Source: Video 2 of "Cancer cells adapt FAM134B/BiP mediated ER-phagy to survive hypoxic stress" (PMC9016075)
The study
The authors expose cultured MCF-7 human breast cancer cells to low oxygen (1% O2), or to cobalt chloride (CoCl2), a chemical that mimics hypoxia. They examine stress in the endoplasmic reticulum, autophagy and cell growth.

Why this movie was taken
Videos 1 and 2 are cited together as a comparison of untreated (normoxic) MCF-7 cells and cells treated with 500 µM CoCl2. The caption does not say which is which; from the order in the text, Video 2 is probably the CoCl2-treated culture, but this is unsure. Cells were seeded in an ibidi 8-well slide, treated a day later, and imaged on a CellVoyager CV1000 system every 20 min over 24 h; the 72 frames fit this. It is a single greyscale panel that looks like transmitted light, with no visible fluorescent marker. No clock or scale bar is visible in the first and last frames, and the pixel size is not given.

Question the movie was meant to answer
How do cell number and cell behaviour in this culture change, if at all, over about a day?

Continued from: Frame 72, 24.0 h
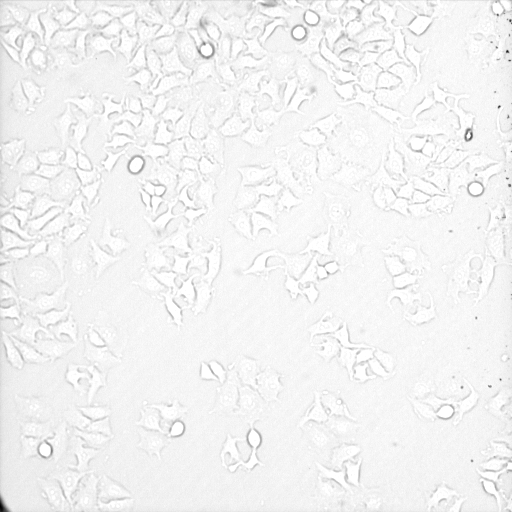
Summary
These MCF-7 cells are adherent epithelial cells that enlarge their islands by dividing in place. For most of the cycle they stay spread on integrin adhesions. At mitosis they probably release most adhesions, and cortical tension rounds them into spheres. They then cleave and respread, often beside their sister.

At 0.0 h the culture was sparse, roughly 180 cells, with no clearly mitotic sphere. The first clear rounding came by 1.7 h and its division by 2.7 h. Only about eight cells rounded in the first four hours, against some 15 to 27 in each later four hours, so division started slowly and then held its pace. Handling or a medium change could explain that delay; the companion well also shows few round cells early. Rounding through cleavage usually took an hour or so, though one corner cell needed about 3 h, and many daughters flattened within 20–40 minutes. By the end the islands were fuller and several had joined, though bare substrate remained. Edge knobs turned over without general blebbing. I saw no clear death. HIF, endoplasmic reticulum stress and autophagy have no readout here.

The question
Cell number rose over the day, through roughly a hundred divisions with no clear loss; by rough hand count that is about a 1.6-fold increase. Islands held their ground, filled in and merged. The direction is clear; the size is approximate, because cells were not all tracked and some cross the edges of the field.

A complete early G1/S block is very unlikely. Two probable sisters born at 3.7 h both divided at about 23.5 h, completing a whole cycle inside the movie, close to the 20–22 h measured in other MCF-7 cultures [PMC2747574]. Late mitoses agree, but depend on assumed phase lengths.

The companion movie, Video 1, also keeps dividing without clear loss. It starts sparser (about 110 cells) and by similar rough counts grows at least as much relative to its start (about 1.9-fold in 23 h). So growth here does not mark this as the untreated well, and slower cycling under cobalt is possible; one field per well and unequal density prevent a verdict. In other work, 300 µM CoCl2 moved MCF-7 into G0/G1 by six days [PMC6091074], longer than this movie. The well labels and replicate fields would settle it.

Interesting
1. An upper-left cell stayed round for about 7.5 h, from 9.8 h, then became knobbly and reattached by 17.9 h as a single body. This could be spindle-checkpoint delay followed by slippage, or temporary loss of adhesion. The long rounding is well supported; its cause is not. By contrast, the sphere by the upper debris stayed round from 3.4 h to the end while neighbours beside it divided. H2B and tubulin reporters would separate mitotic arrest from detachment.

2. The compact lower-left cell stayed in place without a visible division while its neighbours divided, contracting slowly only in the last three hours. It may be a slow-cycling or temporarily quiescent cell. I am moderately sure it is the same cell. FUCCI or a CDK2 reporter with lineage tracking would test this.

3. The two neighbours that rounded together by 23.0 h and became four cells trace back to one division at 3.7 h, so probable sisters kept step within about 20 minutes after a 20 h cycle. A pair in the companion well did the same after about 14 h. Sister cycle times correlate strongly in a colon cancer line (0.73) [PMC6299096], which fits inherited cycle regulators, but two cases cannot exclude chance. Tracking many sister pairs against unrelated neighbours, with nuclear labels, would decide.

